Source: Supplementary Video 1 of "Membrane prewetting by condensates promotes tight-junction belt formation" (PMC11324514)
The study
The authors use MDCK-II cells, a dog kidney epithelial line grown as a sheet, to ask how the scaffold protein ZO-1 and the apical polarity protein PATJ take part in building tight junctions, the belts that seal neighbouring cells together.

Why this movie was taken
It compares two genotypes in a calcium switch. Confluent cells are kept in calcium-free medium for 18 h until their tight junctions are disrupted, then calcium is given back on the microscope. Left panel: wild type (WT). Right panel: ∆L27-PATJ, in which CRISPR-Cas9 was used to delete the N-terminal L27 domain of PATJ, the part that binds the apical Crumbs complex. In both, endogenous ZO-1 carries the fluorescent tag mNeon (mN-ZO1), shown on a black-red-yellow-white scale, brighter meaning more ZO-1. Nothing else is labelled. The printed clock (h:min) runs from 00:00 to 01:31, about 1 min per frame; whether 00:00 is the exact moment of calcium addition is not stated. Scale bar 10 µm.

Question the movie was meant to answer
How does the distribution of ZO-1 change over time after calcium is returned, and does it differ between the two genotypes?

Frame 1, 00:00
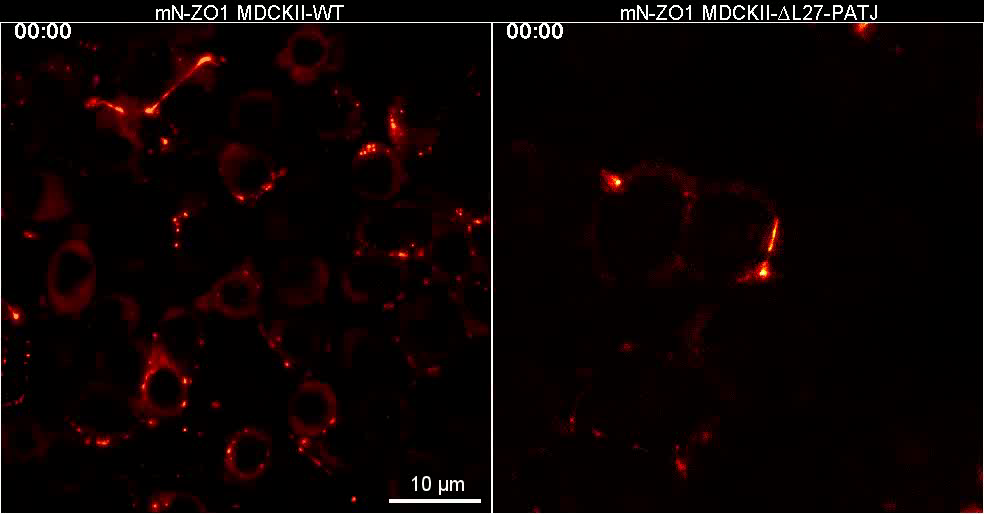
In a confluent MDCK-II sheet, each cell is normally sealed to its neighbours by a continuous tight-junction belt at the border between apical and lateral membrane. Calcium lets E-cadherin hold neighbouring membranes together. Under the membrane, ZO-1 binds claudins and actin-linked partners and, in other work, forms condensates that gather junction proteins. PATJ's L27 domain ties it, through PALS1, to the apical Crumbs complex, so deleting it tests whether that link helps ZO-1 go from scattered clusters to a closed belt once calcium returns.

At the start, both sheets are largely disassembled. In wild type, much ZO-1 sits diffusely in the cytoplasm, ringing dark interiors that are probably nuclei. The rest is held in separate puncta, some strung along cell edges like beads, which could be junction remnants or the first new clusters. A few continuous stretches persist, so disruption is incomplete, or reassembly has already begun. The ∆L27-PATJ cells likewise have no closed belts: two adjoining cells are faintly outlined, with one short bright stretch and a few clusters at their edges. Their dimmer cytoplasm may reflect focal plane or display scaling, so brightness alone cannot yet be read as a genotype difference.

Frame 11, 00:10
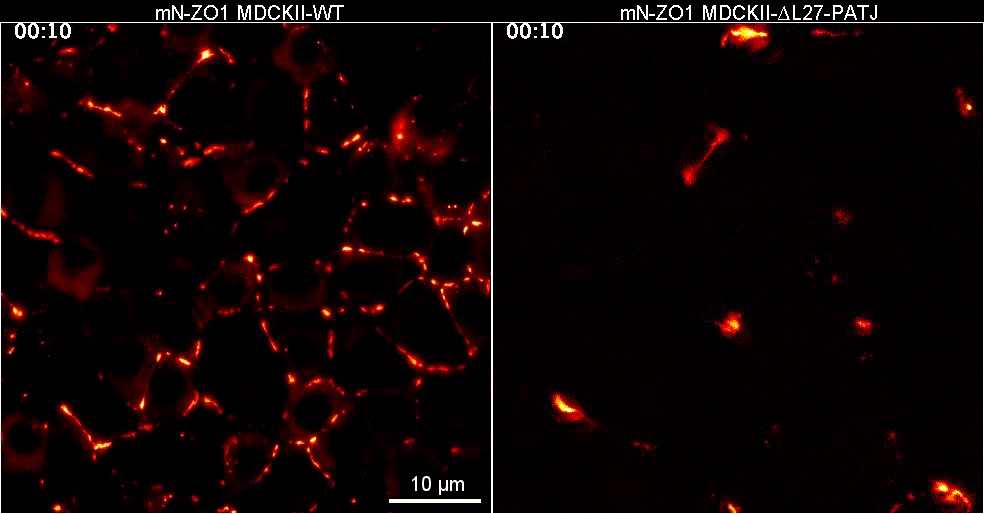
Wild-type cells are now building ZO-1 up on their contacts. Puncta along cell edges multiply over the first five minutes, then lengthen into dashes that line up, so by 00:10 many borders are drawn as broken lines, some of them joined at corners where cells meet. Calcium has probably re-engaged E-cadherin, giving ZO-1 a membrane platform on which clusters grow and spread toward one another. ZO-1 signal in clusters and lines roughly triples, while the diffuse signal fades in some cells but hardly falls overall, so much of the supply probably comes from soluble protein above or below this plane. Gaps remain, so the belts are not yet closed.

The ∆L27-PATJ cells build no comparable network. The bright stretch seen at the start thins in its middle, parts into two spots and fades by about 00:05, while isolated patches brighten elsewhere; one elongated cluster becomes compact. A short segment on what was probably the shared border of the two outlined cells persists and thickens to about 5 µm. ZO-1 can evidently still cluster, but the clusters are not yet joining into a network. The whole field shifts by about 2 µm as the faint outlines vanish, so cells moving through the focal plane could explain part of this turnover.

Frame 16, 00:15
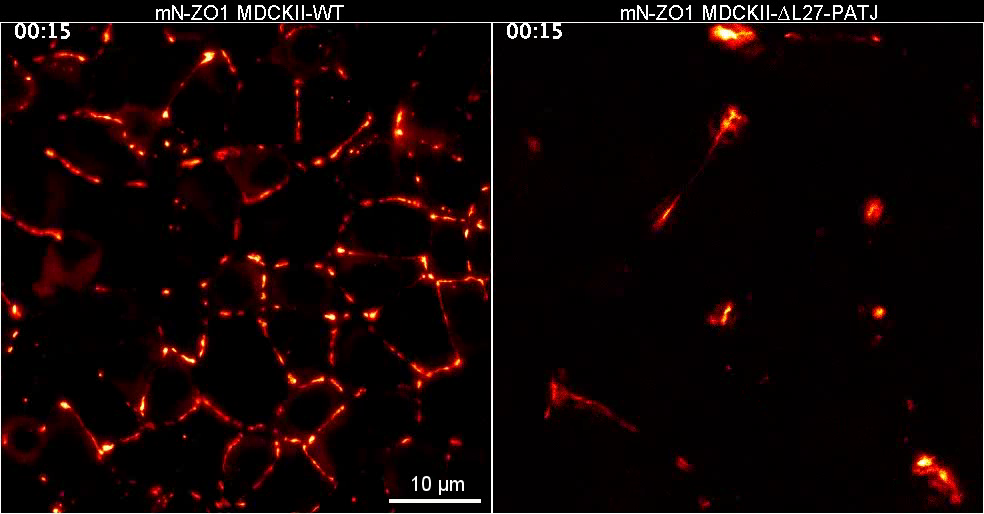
Wild-type cells are now joining their ZO-1 clusters end to end. Along many contacts the dashes lengthen and close gaps, so several borders become nearly continuous lines meeting at cell corners, while a few stay beaded. The cytoplasmic haze dims in some cells but persists in others. This fits clusters growing by recruitment and spreading along membrane already held by E-cadherin, though fusion of neighbouring clusters cannot be distinguished from new ZO-1 filling the gaps.

The ∆L27-PATJ cells now extend ZO-1 along a few contacts. The segment that had persisted lengthens from about 5 to 13 µm, its ends brightening and moving apart while the strand between thins to a thread. Another compact patch opens into a forked line, perhaps at a three-cell corner. The mutant therefore can elongate ZO-1 structures, but most remain isolated. The thinning strand could mean sparse ZO-1 supply, a stretched contact, or a contact tilting through focus.

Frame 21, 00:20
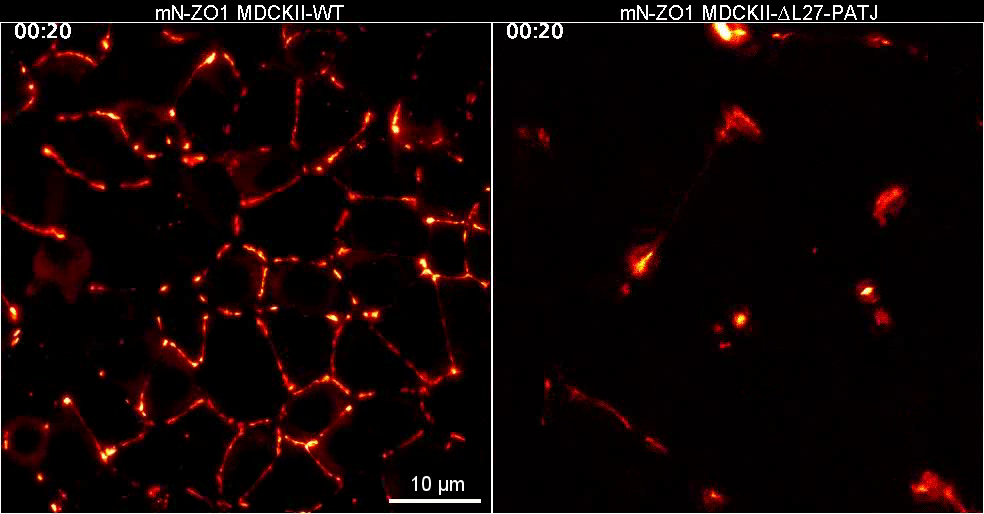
Wild-type cells are now lengthening their ZO-1 lines more slowly than before, with new pieces still appearing as others merge. The total length of lined contact in the field rises by about an eighth in these five minutes, against about a third in the previous five, and the number of separate pieces does not yet fall. One upper-right contact that was bowed becomes straight and more even. Straightening may mean the contact is coming under actomyosin tension as ZO-1 couples it to actin, though no actin is labelled. Gaps and beads remain, so sealing cannot be assumed.

The ∆L27-PATJ cells keep rearranging ZO-1 without building a network. The long segment's ends move steadily apart, from roughly 13 to 19 µm, while the strand between fades almost to nothing; one end brightens and the other broadens. This weakens reading it as simple elongation: ZO-1 is probably concentrating at the ends, or a sloping contact is passing through focus. Elsewhere one compact patch opens into an arc and the lower line lengthens as its fork dims. Clustering and local spreading therefore persist, but ZO-1 does not yet hold continuous coverage between most sites.

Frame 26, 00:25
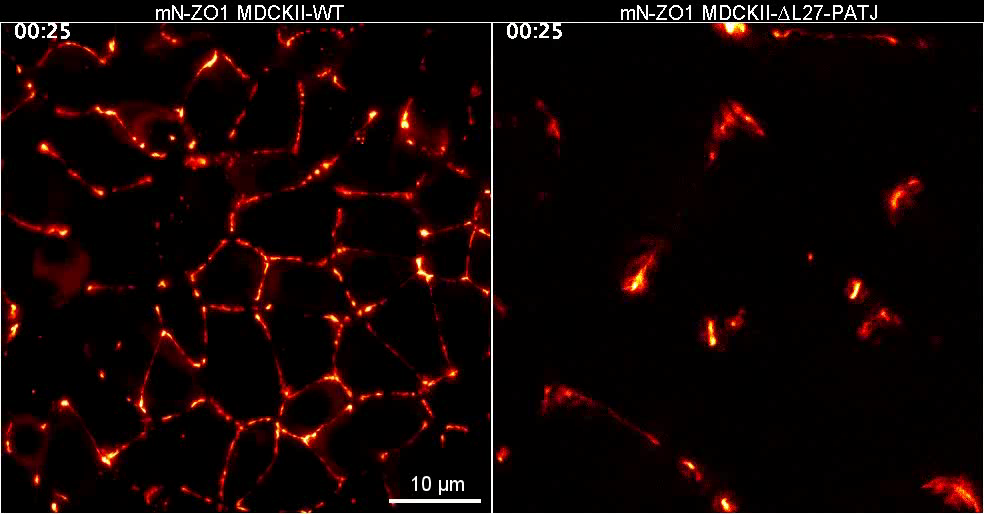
Wild-type cells are now closing many of their remaining ZO-1 gaps. Around several central cells, dashes join into nearly complete polygonal outlines, and an upper border that was fragmentary gains a thin line reaching a neighbouring contact. Closure is already reversible: a long diagonal contact above the centre becomes continuous by about 00:23, then its upper half parts again by 00:25. Several other contacts stay beaded. Edges meeting at corners are mostly straight, consistent with tension across linked junctions.

In the ∆L27-PATJ cells, ZO-1 draws out its most extensive thin lines so far. The lower strand grows from about 7 to 11 µm as a faint, nearly continuous line, although its far segment stays apart and shifts outward. At the edge of the field a beaded thread comes to span about 12 µm between two clusters by 00:25. Elsewhere two neighbouring puncta join within about two minutes into a short rod, which brightens into a bar roughly 3 µm long. Coalescence and spreading along a border are therefore possible without the L27 domain, but the coverage is thin and closes no belt. The long strand higher up is no longer continuous, perhaps because that contact slopes through focus.

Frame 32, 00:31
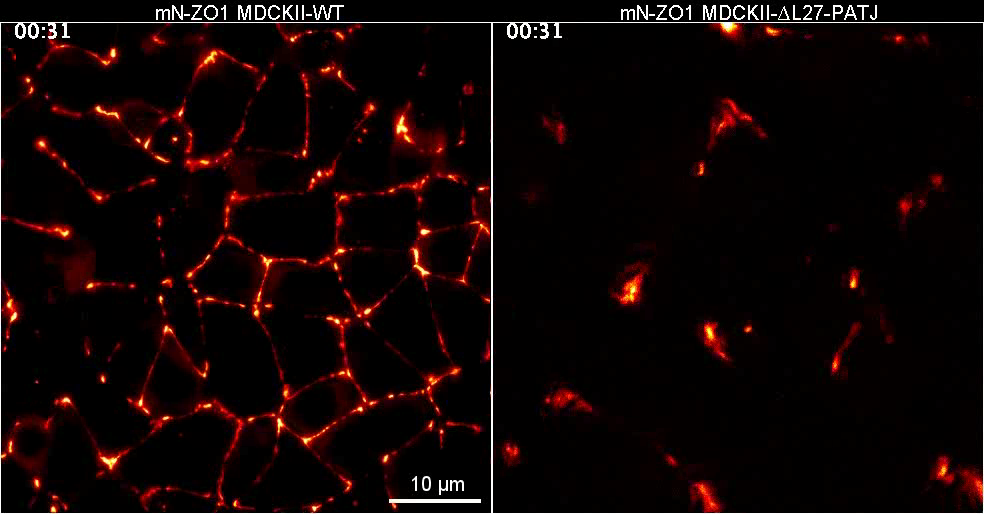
Wild-type cells are now extending their belts into contacts that lagged behind. An upper cell gains a nearly complete ZO-1 outline as its beaded side fills in, a border at the right joins the neighbouring corners, and scattered dots left of centre line up into a beaded contact. Most corners move less than a micrometre, so the joined junctions seem to be stabilising. The diagonal contact that opened by 00:25 is an exception: its upper half remains a faint, dotted trace while ZO-1 gathers at its lower end. Some contacts at the left still end freely, so closure remains uneven across the sheet.

In ∆L27-PATJ cells, ZO-1 structures keep reshaping and lose more connections than they gain. A branched patch stretches into a rod about 5 µm long while its other arm fades and separates; a punctum detaches from a forked patch; the thin lower strand loses its middle by about 00:28, and the thread at the field's edge is fading too. One earlier bar broadens into a wedge, so local condensation need not yield a stable segment. ZO-1 may be poorly anchored without the Crumbs link, though sloping contacts crossing the focal plane could also produce these gaps.

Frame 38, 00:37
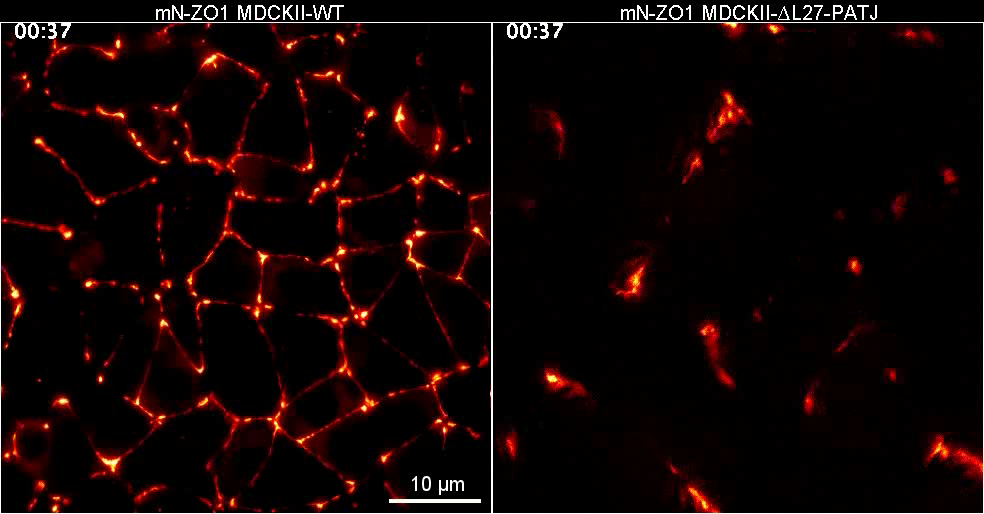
Wild-type cells are now mostly maintaining an assembled network while its slower contacts catch up. In the central cells, most ZO-1 borders stay almost in place and the corners stay bright, as expected if the linked junctions are mechanically stable. At the left, a sparse row of beads gains a thin line down one side of a cell, and an upper-left cell gains a more continuous curved border. Closure is not one-way, however: the top border of one central cell, continuous at 00:30, opens near its right-hand corner by about 00:33, and a small upper-left outline loosens. Either coverage lapses there or those contacts shift in focus.

In ∆L27-PATJ cells, ZO-1 again elongates and then breaks. One strand's bright end moves about 5 µm away while its middle thins, separating into two pieces by about 00:36. A patch nearby extends from roughly 4.5 to 7 µm, whereas a short rod rounds up and a small punctum fades into two. Gradual thinning before separation suggests stretching or sparse ZO-1, probably on moving membranes, although a tilting contact could look similar. Spreading still occurs, but it does not build connected borders.

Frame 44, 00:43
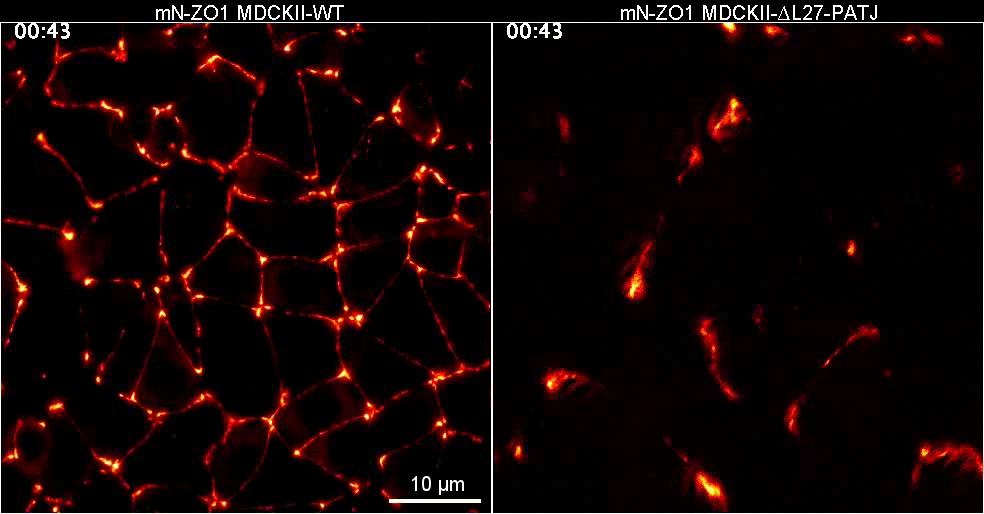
Wild-type cells are now repairing a border that had opened. Across the top of a central cell, the two facing ends of ZO-1 that parted after 00:31 grow back toward each other, leaving only about 1.5 µm of faint dots between them at 00:43. The contact leading from that corner to the upper right remains a thin dotted trace. A small cell at the right gains a more complete outline. Most other borders hold their positions, so ZO-1 is now mainly being added to a stable network, although contacts at the left still end freely.

∆L27-PATJ cells now extend ZO-1 more clearly along what are probably cell edges. One compact patch grows a tapering tail, lengthening from about 5 to 9 µm toward a neighbouring patch that points back at it. Two fragments at the right become a brighter, aligned arc, still gapped. Such growth could mean the mutant is slow to link ZO-1 rather than unable to. Several isolated puncta fade meanwhile, through redistribution or loss of focus.

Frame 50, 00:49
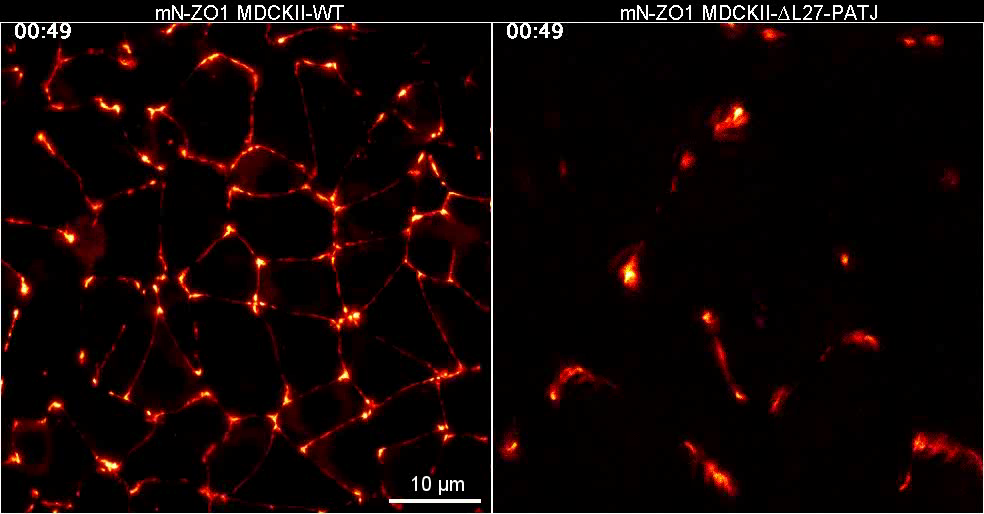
Wild-type cells keep most of their ZO-1 network in place, but local coverage is still reversible. The central cell's reopened top border becomes continuous by about 00:46, and contacts around a small cell at the right shorten and rearrange. Meanwhile, a gap opens in the left border of that central cell, an upper-left border breaks between bright ends, and the small neighbouring outline opens further. ZO-1 therefore probably still exchanges or shifts along young contacts, although focus could contribute.

The ∆L27-PATJ cells do not hold the links that seemed to be forming. The tapering tail breaks into faint dots and recedes from about 9 to 5 µm as its patch becomes compact, and the aligned arc at the right loses its middle within about three minutes, weakening the idea of slow linking. A beaded strand smooths and thins before its bright end separates, while another patch opens into an arc. ZO-1 can still line short edges, but continuity is short-lived, perhaps because coverage is sparse or poorly anchored, or because sloping contacts move through focus.

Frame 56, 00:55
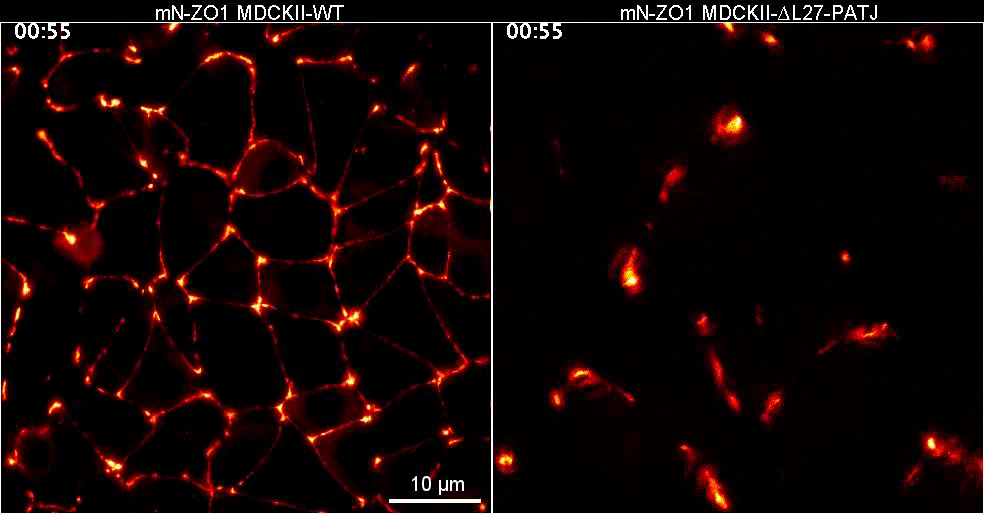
Wild-type cells are repairing gaps in a network that otherwise holds its shape. The central cell whose left border had opened by 00:49 regains a continuous ZO-1 line there, so that break was a short-lived lapse in coverage, or in focus, rather than loss of the contact. Most corners barely move, as expected of borders anchored by adhesion and actin. A few small cells show more cytoplasmic haze, so recruitment from the soluble pool is not uniform, although focus could contribute.

∆L27-PATJ cells again spread ZO-1 locally. The broken arc at the right straightens and rejoins its dotted tail, growing from about 6 to 8 µm, while the lower-left arc extends its tail and an upper punctum becomes a short rod. Yet the central strand separates from its bright head by about 00:52, and the lower-right patch fragments. Links therefore form and fail at different contacts, without accumulating into a belt; contacts sloping through focus could produce some of this.

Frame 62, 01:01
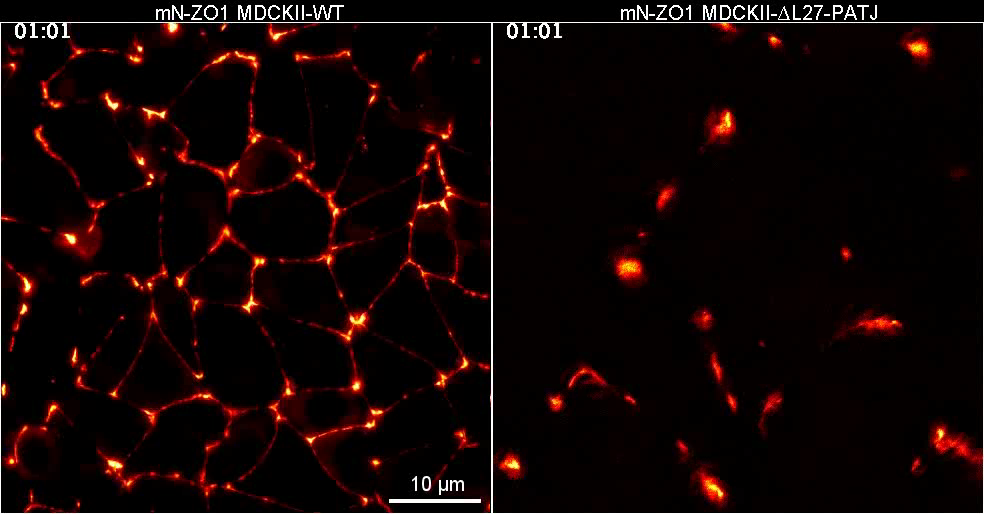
Wild-type cells are now keeping a largely finished network and filling in remaining thin stretches. Most corners and borders shift by less than a micrometre. A central cell's left border, sparse near its upper end at 00:55, becomes a more continuous dotted line, and the small cell at the right keeps its outline. Cytoplasmic ZO-1 dims slightly in a few cells, consistent with continued recruitment to contacts, although bleaching or focus could contribute. Some contacts at the left still end freely.

∆L27-PATJ cells again lose continuity more than they gain it. The arc that had rejoined its tail fades at that end from about 00:59, shortening from about 8 to 6 µm, so coverage of that stretch lapses again. The central strand thins into two pieces, the lower-left arc narrows and separates from its tail, and an elongated patch rounds up. One short patch does draw out a thin tail. ZO-1 thus still spreads locally, but probably without anchorage dense enough to hold a line; sloping contacts crossing focus remain possible.

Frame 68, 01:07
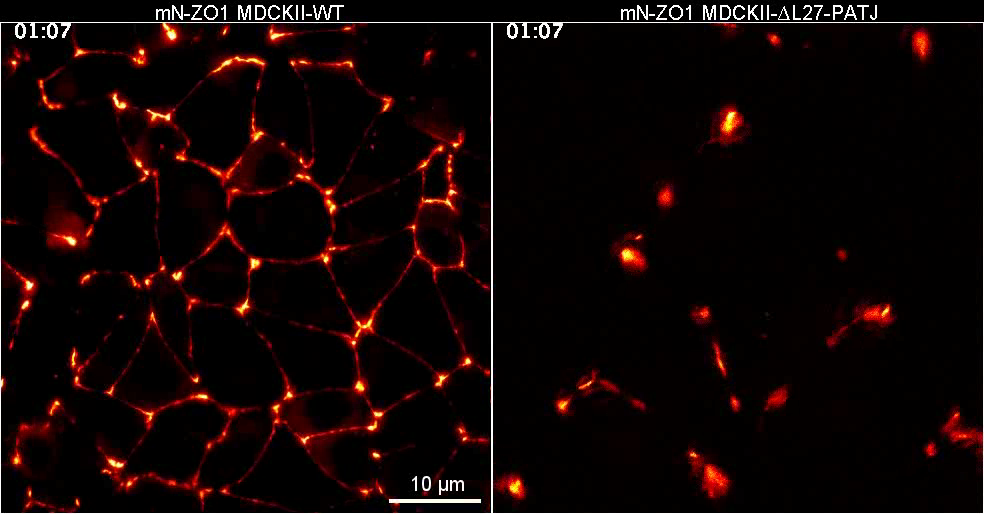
Wild-type cells are now mainly maintaining their ZO-1 network, with limited remodelling. Most corners and borders stay in place, while the small cell at the right rounds up inside a nearly complete outline as its lower border moves inward. Its neighbours stay attached throughout, so the belt seems able to change shape without breaking. Cytoplasmic ZO-1 persists in a few cells, and some contacts at the left still end freely.

∆L27-PATJ cells regain two recently lost links. The lower-left arc rejoins its tail within a few minutes, flattens and reaches almost to a neighbouring punctum, spanning about 9 µm. The right-hand patch again shows a tail along its former course, so the contact probably persists while its ZO-1 coverage, or focus, fluctuates. Meanwhile, the central strand separates from its lower end and a nearby elongated patch becomes compact. Local links still do not add up to a belt.

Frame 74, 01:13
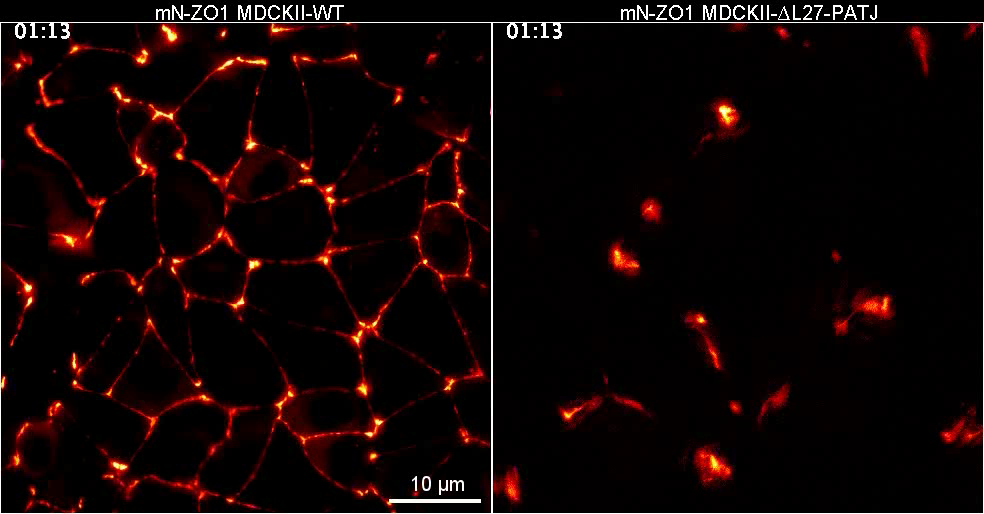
Wild-type cells are holding an almost finished ZO-1 network, with only small adjustments. Most corners and borders stay put, and the small cell at the right keeps its outline. The small upper-left outline that had loosened earlier looks more complete, so that opening was reversible. One upper-right border becomes sparser, however, and contacts at the left still end freely.

∆L27-PATJ cells are spreading ZO-1 along short stretches more than breaking it. The central rod joins the cluster above it by 01:13, forming a strand about 6 µm long, but the gap to its former lower end widens. Two other patches stretch to about 5 µm. The lower-left arc becomes smoother, with a faint third branch at its bend, probably a three-cell corner, although coverage thins there. ZO-1 can therefore follow cell edges without the L27 domain, yet gains at one end are offset by gaps at another. Tilted contacts entering focus could also lengthen these pieces.

